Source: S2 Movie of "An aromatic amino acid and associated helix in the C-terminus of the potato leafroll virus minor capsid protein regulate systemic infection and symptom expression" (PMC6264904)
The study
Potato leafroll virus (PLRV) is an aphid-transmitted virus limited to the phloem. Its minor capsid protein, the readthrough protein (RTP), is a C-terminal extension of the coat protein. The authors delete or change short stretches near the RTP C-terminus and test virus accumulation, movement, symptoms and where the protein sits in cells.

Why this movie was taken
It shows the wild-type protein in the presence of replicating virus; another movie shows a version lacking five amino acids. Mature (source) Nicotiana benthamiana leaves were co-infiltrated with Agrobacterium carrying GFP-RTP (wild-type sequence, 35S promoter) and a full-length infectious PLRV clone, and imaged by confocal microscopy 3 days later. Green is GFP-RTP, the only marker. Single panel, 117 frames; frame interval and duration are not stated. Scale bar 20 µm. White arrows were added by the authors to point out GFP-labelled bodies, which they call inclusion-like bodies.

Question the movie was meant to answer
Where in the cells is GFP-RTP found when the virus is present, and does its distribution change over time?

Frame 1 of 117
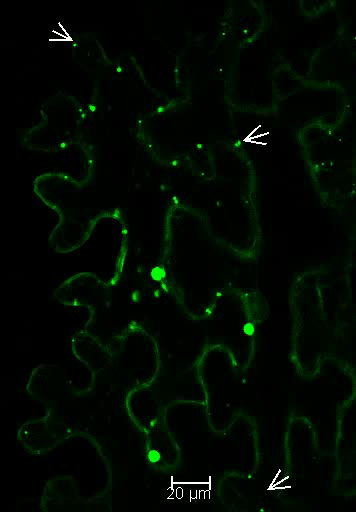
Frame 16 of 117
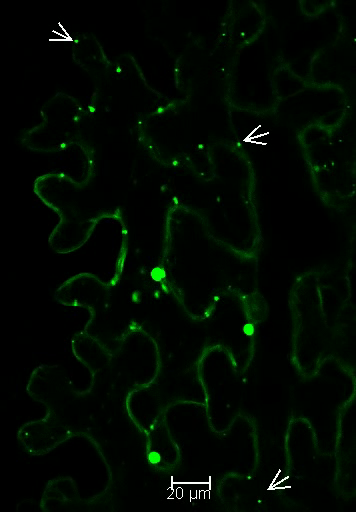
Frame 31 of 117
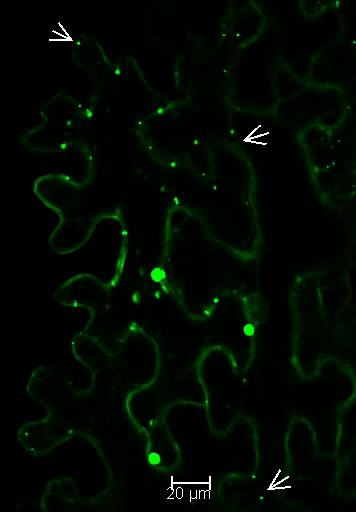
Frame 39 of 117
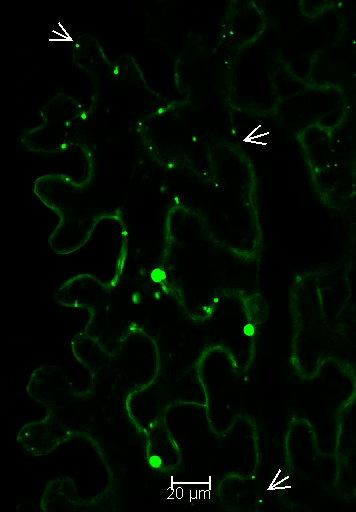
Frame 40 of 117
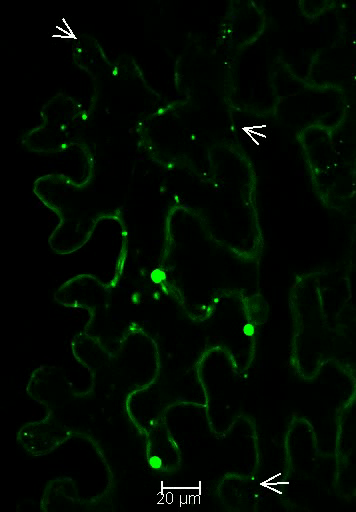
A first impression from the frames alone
A fixed GFP-RTP body spans the cell margin as a transverse bar, then becomes a rounder, off-centre spot. Seen: for most of the movie this punctum is elongated across the margin, looking like two joined spots on opposite sides of it, while other bodies move past or away. From about frame 93 it looks rounder and lies slightly to one side. Known: plant virus movement and capsid-related proteins can mark plasmodesmata, and signal on both faces of a wall is one expected look. Inference: this may be a paired deposit at a wall-crossing site, later losing or moving one half. The notes recorded its fixed position but not its transverse shape or late shape change. It is only a few pixels wide, so confidence in the paired structure is low.

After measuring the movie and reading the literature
Two touching viral protein bodies slide together
A bright bar of a plant-virus coat protein lying across the edge of one leaf cell fits two touching dots that slide together along the wall before one side dims, recovers and dims again, so it looks more like a small cluster than a plug fixed through the wall, although no marker or depth image tests this.

Which cell each half lies in, and whether this is a plasmodesma, cannot be tested in this movie: there is no marker and no z-stack.

Potato leafroll virus makes a minor coat protein whose GFP-tagged form gathers into bodies along leaf-cell margins when virus is present. The first reader picked one body lying across a margin and proposed a pair at a wall crossing that later loses or moves one half.

The bar is real: about 2.4 by 1.9 µm, wider across the margin than along it. It is one of 2 such sites among 22 scored. Its two parts are not visibly separated, but a two-lobe model that allows for clipping beats a single elongated body in 81 of 82 early frames, and synthetic single bodies do not pass the same test. This went against my first reading of a single clipped clump, and supports the reader's 'two joined spots'.

The late change is real but earlier and not one-way. The left side fades from about frame 60, is low at 91-92, returns at 93-101, drops from 102 and is nearly gone at 113-117. Thirteen other bodies do not jump at those steps. Slow focus loss is present and may add to the gradual part.

The body is not strictly fixed. Both lobes move together by about 0.65 µm along the wall and back (step r = 0.94 in frames 60-101; seven other bodies do not follow it), while the wall beside it moves 0.15 pixel or less. A cruder centroid gave weak or negative step correlations (0.19, -0.04, -0.26), partly because the left signal vanishes, so the joint motion rests on the model fit and on the block positions, and is claimed for one body only.

The other transverse bar is informative. At frames 100-103 a round dot separates from it into the cell interior and the remainder on the margin fades. So 1 of 2 bars visibly comes apart on one side. In the target no departing dot was seen.

The simplest account is two touching inclusion-like bodies, loosely held in the peripheral cytoplasm, with one moving out of plane. A pair facing across a wall is less likely but not excluded. The deletion movie gave 0 of 4 scorable sites, a weak absence.

The source paper already reports the bodies, their closeness to plasmodesmata and that they traffic and accumulate together; Fig 6A c shows uncommented pairs and bars. Vesicles at opposite ends of plasmodesmata are described for turnip mosaic virus. What is left as new is the detailed behaviour of two bars.

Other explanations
1) Paired deposit on both faces of a wall-crossing site (about 18%). For: two lobes fit better than one; the bar spans a margin whose lower stretch is double-lined, peaks about 4 px apart; the paper counts 28% of bodies on and 51.5% beside a plasmodesmal marker. Against: both lobes slide along an almost still wall and return; the other bar splits with its dot leaving into a cell interior. No marker. 2) Slow focus drift as the main cause of the late change (about 12%; a likely contributor). For: adjacent wall sharpness falls to about 0.55 and a large body to about 0.72, more than the 6% loss of mean signal. Against: reversals; 13 other fixed bodies show only ordinary changes at f92-93, 101-102, 108-109 and 112-113 (median 0.014-0.020, overall 0.016). Some of those bodies do lose 30-40% over the whole film, so gradual loss is not unique to the target. 3) One elongated clipped body (about 5%): loses in 81 of 82 early frames, wins in 4 of 35 late ones. 4) Compression, arrow edits or bleaching (about 5%): one reversal (108-109) coincides with a compression step, the other three do not; colour subsampling did not make a bar.

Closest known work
Nearest: PMC6264904 (the source; opened in passages). Same protein, same bodies, plasmodesmal association, bodies that traffic and accumulate together; left over is only the detailed behaviour of 2 bars (joint sliding in 1, splitting in 1). PMC3885808 (opened): turnip mosaic virus 6K2 vesicles 'at the opposite ends of PDLP1-labeled PD', and vesicles entering the next cell; same paired look, different virus and protein, with markers. PMC6265731 (opened): PLRV P3a/P17 bodies are mobile and 'stalled briefly' at P17-labelled plasmodesmata; same virus, different proteins. PMC3560349 (opened): potato virus X, coat protein in plasmodesmata from cited work. PMC3972232 (opened): polerovirus readthrough protein proposed to bridge virions to plasmodesmata; no imaging of this found. PMC5537658 and PMC12052393 were seen as search results only, not opened.

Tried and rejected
Moment-based shape did not show the bar, and an orientation-based detector scored the target 0.87-1.00, so it missed the visible case; both replaced by a half-maximum mask. My earlier claim that clipping alone would favour two lobes was tested and failed: synthetic clipped single bodies, round or elongated, did not favour two. Column centroids failed at f108 and f113-117 where the left signal is nearly absent. In the fit, 3 of 42 frames in f60-101 and all of f102-107 fell below the left-lobe cut, so joint motion is claimed only to f101. First version of that fit stopped with an error. S1 could not be scored.

